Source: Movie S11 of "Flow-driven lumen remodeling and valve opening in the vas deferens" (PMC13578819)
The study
The authors image the vas deferens, the duct that carries sperm, in living anaesthetised mice. They trigger contraction with phenylephrine (PE), an adrenergic drug applied to the exposed duct, and ask how the duct wall, its lumen, the sperm and kinase signalling behave.

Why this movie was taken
It follows the distal part of the duct, which the authors call the distal wrinkle region, live during PE stimulation. The mouse is an adult male carrying Pax2-LynVenus, a fluorescent reporter that labels the plasma membrane of epithelial cells and of sperm; it is shown in greyscale, one panel. Imaging is intravital two-photon microscopy through the exposed duct. The printed clock runs from 5 to 119 sec over 71 frames, about 1.6 s apart on average; it is probably time from PE treatment, but this is not stated. Scale bar 100 µm.

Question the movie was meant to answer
What happens to the epithelium, the lumen and its contents in this region over about two minutes of PE stimulation, and when?

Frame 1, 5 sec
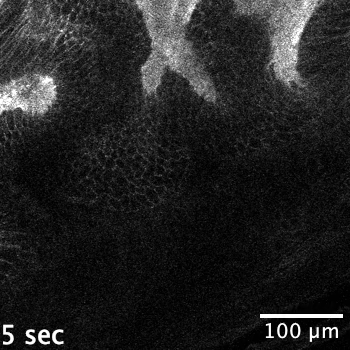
The vas deferens is a sperm store and a pump. A folded epithelium of tall columnar cells lines its lumen, wrapped in a thick smooth muscle coat. In other work, sympathetic nerves drive emission by releasing noradrenaline and ATP; noradrenaline acts on α1-adrenoceptors to raise muscle calcium and contract the wall within seconds. PE mimics the noradrenaline arm, so the experiment asks how muscle force reaches the folded lining and the stored contents.

At 5 sec the duct still looks relaxed, or at most barely responding. LynVenus outlines the epithelial cells, as a honeycomb where the optical plane cuts them crosswise and as parallel palisades where it cuts them lengthwise, as beside the bright pocket. Between the folds the lumen remains open as branching clefts tens of micrometres wide, filled with strong signal that is probably densely packed sperm, whose membranes also carry the reporter. One pocket is brighter and grainier than the forked clefts, perhaps because its sperm are denser or less mobile, though depth could contribute. The muscle is unlabelled, so its contraction must be inferred from how the epithelium and lumen deform. The dim zone outside the folds probably includes connective tissue and muscle, as well as epithelium poorly captured at this depth.

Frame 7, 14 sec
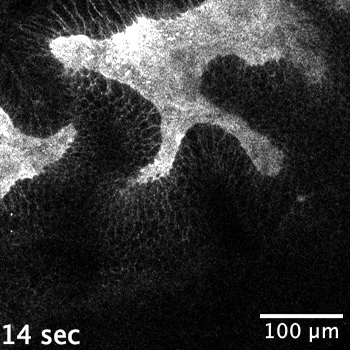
The muscle coat is probably contracting now, hauling the folded lining through the imaging plane faster than the epithelium could remodel itself. By 6 sec the tissue has already shifted sharply, so the duct may not have been as relaxed at 5 sec as I suggested. The sperm-filled clefts shrink and almost leave the plane by 8 to 9 sec, leaving mostly honeycomb epithelium, then reappear from 11 sec and join into a broad, branching lumen by 14 sec.

That loss and return need not mean the lumen emptied and refilled: a moving, twisting duct would expose different levels of the same folds. Real squeezing or inflow from a neighbouring segment could contribute, but one plane cannot separate them.

The epithelium stays continuous, its columnar cells fanning around rounded folds and bordering the lumen smoothly. Brighter, grainier contents now merge with dimmer contents in one space, so sperm packing probably varies within a connected lumen.

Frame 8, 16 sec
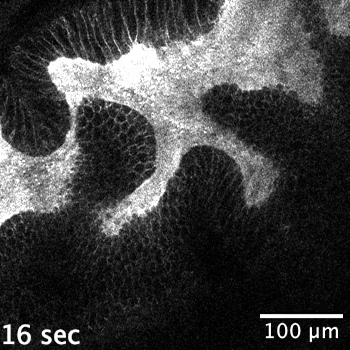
The lumen is starting to open in this plane while the muscle coat is probably still hauling the duct. In under two seconds the folds and their clefts shift together by roughly 25 to 30 µm, yet the sperm-filled area grows by about a third, from roughly 50,000 to 66,000 µm². The fold tips keep their rounded outlines, so the epithelium looks carried and tilted rather than remodelled. True opening and a change of level could both contribute.

The separate sperm-filled pocket now joins the main lumen through a channel about 10 µm wide between two facing folds. Sperm may have been pushed into a closed cleft as the folds parted, or the plane may have reached a level where the cleft was already open; the honeycomb and palisade membranes sharpen at the same time, which favours some change of level. Either way, the two pockets probably belong to one branching lumen.

The densest contents stay lodged against the same stretch of wall as it moves, so I see no clear bulk flow of sperm past the epithelium. The lining remains continuous, its tall columnar cells still reaching the lumen surface.

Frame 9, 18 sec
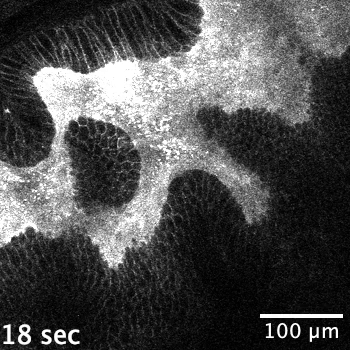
The lumen keeps widening as the duct is displaced. The folds move a further 20 to 30 µm in under two seconds, the lower ones farther than the upper, and the sperm-filled area grows by another quarter. The central fold shows the change best: at 16 sec a bridge of epithelium joined it to the wall below, and now sperm-filled lumen surrounds it as an island of honeycomb cells. Epithelium could hardly part and reseal this fast, so the plane now cuts the fold nearer its crest, with lumen passing over a dip in the ridge. Either the plane has changed level, or the fold is being lowered as the lumen fills.

One plane cannot separate these, but real opening is plausible. In the study's companion three-dimensional views of the same region, the lumen is a set of narrow branching clefts after control treatment and a wide channel with shallow folds after PE.

The densest contents still line the same stretch of upper wall, while coarser grains appear at the central junction, perhaps sperm clumps being stirred or newly brought into view.

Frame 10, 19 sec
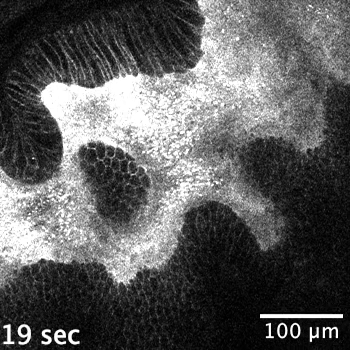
The facing folds are now separating, so the lumen is probably opening as well as moving. The upper wall travels about 20 µm, while the tip of the rounded lower fold moves about 40 to 45 µm and away from it. The gap between them widens from about 120 to 165 µm in under two seconds, more than a rigid shift of the duct could give.

Tilt or a change of level could explain part of this. The central epithelial island shrinks by about a third and its honeycomb sharpens, as expected if the plane cuts nearer the crest of that fold, whether the plane moved or the fold was lowered. Cells of the lower wall also switch from lengthwise palisades toward crosswise honeycomb, while the upper wall stays cut lengthwise. The columnar cells look reoriented relative to the plane rather than remodelled. Contents pushed in from a neighbouring contracting segment are a likely source of real dilation.

The densest sperm still fill the same recess in the upper wall, but coarse grain now spreads across the central lumen. That could be stirring or newly exposed contents, and two frames cannot show net flow.

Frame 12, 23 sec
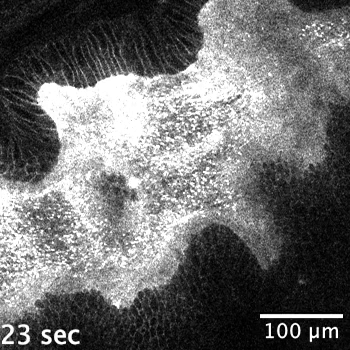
The folds on the two sides of the lumen are still moving apart, but more slowly. The lower fold shifts about 20 µm by 21 sec and only 5 to 8 µm more by 23 sec, while the upper wall rises slightly, then nearly stops. The gap between them reaches about 195 µm, so the lumen is probably filling, though the muscle force behind this cannot be read from an unlabelled wall.

The epithelial island narrows and then loses its honeycomb, leaving a blurred shadow within the sperm. The plane is leaving that fold through its crest. Cells could hardly retract this fast, but a fold can be lowered or flattened as the lumen around it fills, so this fits real opening as well as a change of level.

The sperm now form streaked, coarse-grained bands around sparser patches, consistent with shearing or stirring as the walls move. Motion during scanning could exaggerate the streaks, and net flow remains unproven. The dense contents stay in their upper recess, next to a continuous epithelial lining.

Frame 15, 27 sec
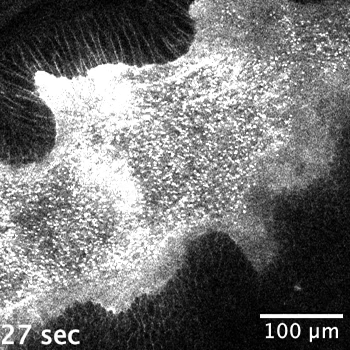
The lumen continues to open in this plane, the gap between facing folds reaching about 210 µm. The upper wall rises about 16 to 20 µm, while the crest of the lower fold drops only about 10 µm. The two walls now move in opposite directions, as real widening would require, and simple carriage of the duct would not do this. The lining's outline stays smooth and rounded.

The last shadow of the epithelial island fades by 24 sec and is gone by 26 sec, so the plane no longer cuts that fold. A band of dense sperm takes its place, perhaps a layer that was lying against the crest. Coarse grain, probably individual or clustered sperm, replaces hazy contents across the main lumen and spreads into the cleft on the far side. This suggests that the haze partly reflected sloping epithelium near the plane, not just looser packing.

The streaks have largely broken up into speckle. Yet the speckle in the open lumen cannot be matched from one image to the next, although the palisade membranes can, so the sperm are being carried quickly, stirred, or moved through the plane. The densest sperm remain against the upper recess. Filling from a neighbouring segment fits this better than emptying.

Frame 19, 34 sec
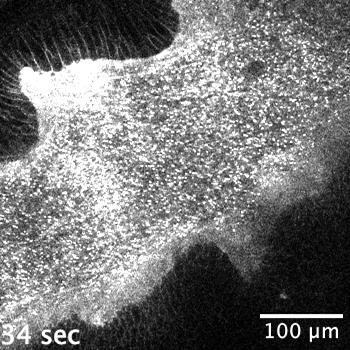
The contents of the lumen are probably now flowing past the folded wall, the best evidence so far for bulk sperm transport. A dim, rounded body about 20 µm across appears below the small upper fold at 31 sec, between the folds at 32 sec, and beyond the large upper fold at 34 sec. If it is one body, it advances in near-equal steps of about 150 µm, or roughly 90 µm/s. The wall shifts only about 20 µm over the whole interval, so its drift cannot explain that path. The body could be a shed cell or a sperm-free clump. Three separate bodies remain possible, and direction along the duct is unknown.

The dense band left by the fold crest breaks up by 32 to 34 sec, consistent with sperm being mixed or carried off, while the densest sperm stay lodged in the upper recess, sheltered from the stream. Facing folds separate by another 15 to 20 µm, so inflow from a contracting neighbouring segment becomes more plausible, though plane shift still contributes.

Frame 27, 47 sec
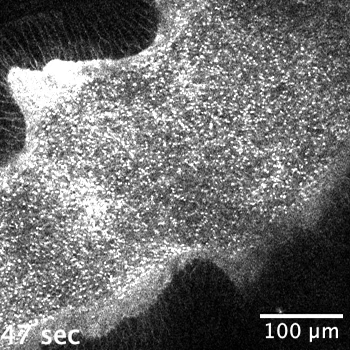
The lumen is still opening in this plane, but more slowly. The facing folds separate by another 20 µm or so over 13 seconds, roughly half the earlier rate, mainly because the lower fold recedes; the upper wall mostly slides sideways by 15 to 25 µm. The lining stays smooth and continuous, still looking carried rather than remodelled. Grainy sperm replace haze along the far lower wall, as expected from inflow or from the plane leaving a sloping flank.

The sperm in the open lumen are probably still streaming. Their grain pattern is wholly new in each image while the palisades of the lining barely change, so contents are replaced or rearranged within 1.6 seconds. Grains drawn out into short streaks at 34 to 36 sec look rounder from about 39 sec, consistent with a slower stream than at 34 sec, but the dim body has gone and no tracer gives speed or direction here.

The dense sperm in the upper recess, which I called sheltered, shrink gradually from their lumen-facing edge toward the corner. Flow or mixing is probably loosening this packed store, though a change of level could also trim it. I see no squeezing shut or emptying yet.

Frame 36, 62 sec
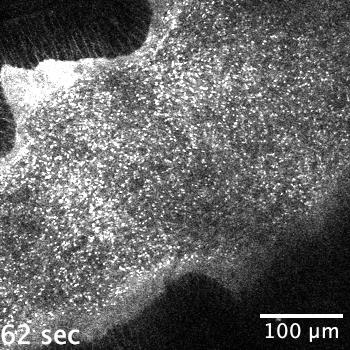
The sperm are visibly streaming through the lumen, and the stream is slowing. From about 50 sec the same grains can be recognised in successive images: they move together at about 33 µm/s at 51 sec, 25 µm/s at 54 sec, 15 µm/s at 57 sec and 10 µm/s at 62 sec. They pass the small upper fold and head toward and beyond the large one, the direction the dim body took at 31 to 34 sec. This is bulk transport, far larger than any wall motion.

A loosely dense patch nevertheless stays in the same place between the folds. Grains move through it, so it is probably a standing zone of denser or better-imaged sperm rather than one trapped group.

The lumen is nearing a steady width in this plane, so muscle force is probably being held, or has fallen, rather than still building. The lower fold drops about 10 to 15 µm over the interval, while the upper folds only slide about 10 µm along. The lower crest also loses its sharp palisades, so a change of level still contributes. The lining stays continuous.

The packed sperm in the upper recess turn grainier after 57 sec; they may be loosening, but depth could explain part of this. I still see no emptying.

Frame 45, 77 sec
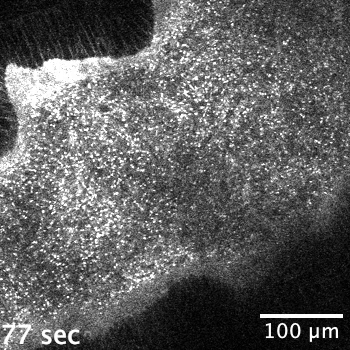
The duct wall is now nearly steady, but the stored sperm are still being carried, unevenly in time. The stream slows to about 6 µm/s by 67 sec, surges to about 22 µm/s at 70 sec and 18 µm/s at 72 sec, then falls to about 5 µm/s by 77 sec, always past the small upper fold and toward the large one. Sperm are carried about 150 µm in these 15 seconds. At the surge the upper folds slip about 5 µm the same way, so a brief contraction here or in a neighbouring segment may have pushed the contents, though breathing could move both.

A dark body about 10 µm across, perhaps a shed cell or sperm-free clump, rides this stream below the packed sperm. It slows from about 22 µm/s at 70 to 72 sec to about 4 µm/s by 77 sec, matching the sperm around it, so it reports bulk flow rather than its own movement. The loosely dense patch stays put as grains pass through it.

The packed sperm remain in the upper recess, their grain pattern held still against the wall beside the moving stream. The facing folds keep almost the same separation and the lining stays continuous.

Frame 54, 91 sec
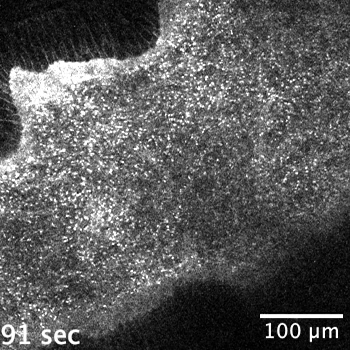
The sperm are still carried along the lumen, but now in weak, back-and-forth surges. They move forward at about 8 µm/s around 78 sec, slip back at about 3 µm/s around 82 sec, and surge forward again at 8 to 10 µm/s from 86 to 89 sec before stalling at 91 sec. The forward steps win, giving roughly 65 µm of net travel in the same direction as before.

The duct itself is close to a plateau, with the muscle probably holding a steady tone or partly relaxed. The upper folds and their packed recess swing a few micrometres, roughly in step with the sperm, and end about 5 to 8 µm from where they began. Weak rhythmic contraction could drive both, but breathing sampled every 1.6 seconds could look the same. The lower crest recedes only about 5 µm and the lining stays continuous.

The small dark body can't be followed beyond 80 sec, and the loosely dense patch only drifts slightly as grains pass through it. The packed sperm hold still against the recess wall, although they look less saturated. Because signal fades more widely too, depth or bleaching could explain that as well as loosening. The lumen remains wide and full of sperm.

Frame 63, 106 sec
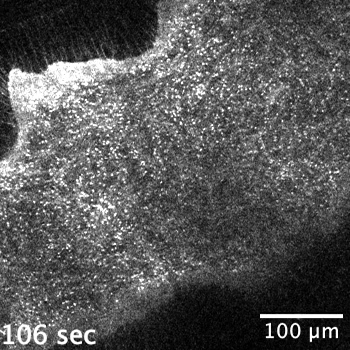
The sperm have slowed to a creep. They drift back at 1 to 2 µm/s from about 93 to 95 sec, then forward at 2 to 3 µm/s from 96 to 104 sec, giving only about 25 µm of net travel, still toward and beyond the large upper fold. The loosely dense patch moves about 10 µm at most, although it becomes more diffuse. A faint dark spot about 10 µm across sits close beside the small upper fold from about 96 to 106 sec without moving measurably, while sperm farther out creep past, so contents next to the wall are almost still. Slower movement near the wall is what viscous flow along the duct would give.

The duct stays on its plateau, with the muscle holding a steady tone or having partly relaxed, and I see no new squeeze. The upper folds shift only a few micrometres and the lower crest recedes by a few micrometres. The lining stays smooth and continuous, and the lumen remains wide and full.

The packed sperm still fill the upper recess with no clear loss, so the progressive loosening I proposed remains unproven. Epithelial membranes and sperm dim together, which points to bleaching or depth rather than emptying.

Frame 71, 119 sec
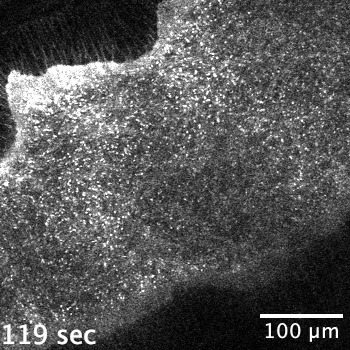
The sperm make one more forward surge, about 7 to 8 µm/s at 106 to 109 sec, then stall, slip back at about 2 µm/s from 112 to 115 sec and edge forward again by 118 sec. Net travel is about 30 µm, so transport through this segment has nearly stopped but not ended. The loosely dense patch loses its compact core by about 111 to 114 sec and merges into a broader, uneven band, as the surge and slow mixing could produce, though a small focus shift could also blur it. The packed sperm stay still in the upper recess.

The duct ends the movie on its plateau: the upper folds sway only about 5 µm, the lower crest barely moves and the lumen stays wide and full. The muscle is probably holding a steady tone or has partly relaxed, and I see no new squeeze.

Across the two minutes, rapid displacement gave way to opening until about 47 to 60 sec. Sperm streamed one way, probably fastest near 34 sec, then slowed to a creep broken by brief surges. The lining stays continuous, and this segment never visibly empties. Its gain in width probably reflects filling from a neighbouring segment, but one plane cannot exclude a change of level.

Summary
The vas deferens stores sperm within a folded, columnar epithelium and drives them with its muscle coat. In isolated mouse ducts PE contracts that muscle through α1-adrenoceptors, largely by releasing noradrenaline from nerves (PMC9546997). The muscle is unlabelled here, so its contraction is inferred. From 5 to 19 sec the folds and sperm-filled clefts are displaced sharply. The clefts nearly leave the plane by 8 to 9 sec, then return as one branching lumen by 14 sec. The lumen then widens: the gap between facing folds grows from roughly 120 µm at 18 sec to 165 µm at 19 sec, 230 µm at 34 sec and 265 µm at 60 sec, with little change to 119 sec. An epithelial island vanishes by 26 sec, as its fold is lowered or the plane leaves its crest. Sperm stream one way past the folds. A dark body suggests about 90 µm/s at 31 to 34 sec; grains followed directly slow from about 33 µm/s at 51 sec to 10 µm/s at 62 sec and 1 to 3 µm/s by 91 to 104 sec, broken by brief surges. The lining stays continuous and the lumen remains full.

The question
The movie answers this well for timing and less well for cause. The folded epithelium is displaced first (5 to 19 sec), its folds then separate and the lumen widens, mostly by 47 to 60 sec, and a plateau follows. Comparing 18, 34 and 77 sec shows this best. Sperm are carried through in one main direction and the stream fades after the lumen has opened. After 14 sec the segment neither squeezes shut nor visibly empties, so this stretch behaves as a filling channel, probably fed by a contracting neighbour. One moving plane cannot by itself separate dilation from a change of level. However, the study's companion three-dimensional views show narrow branching clefts after control treatment and a wide lumen with shallow folds after PE, which supports real opening. Companion recordings of sperm also show disordered motion before PE and aligned flow two minutes after it. The direction along the duct, muscle force and the exact time of PE remain unknown.

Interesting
First, the lower fold looks broader and its flanking clefts shallower at 77 and 119 sec than at 18 sec. Folds might flatten to make room for sperm without stretching cells. Confidence is moderate, because the companion PE volume also has shallow folds but comes from a separate preparation. Fast volumetric imaging of one segment before and after PE, measuring fold height and cell dimensions, would test it.

Second, packed sperm in the upper recess keep a nearly fixed grain pattern from about 64 sec, while sperm a few tens of micrometres away surge past at up to 22 µm/s. Recesses could retain sperm through low flow or adhesion. Their stillness is fairly certain; the cause is not. Photoactivating recess sperm, or adding tracer beads, would compare residence times.

Third, late flow comes in forward surges near 70, 78, 88 and 107 sec with small reversals between, and the wall sways slightly with them. Rhythmic contraction upstream could drive this. Breathing sampled every 1.6 seconds could mimic it, so confidence in the cause is low, although the surges themselves are clear. Faster imaging with breathing recorded, or clamping the duct upstream, would test it.

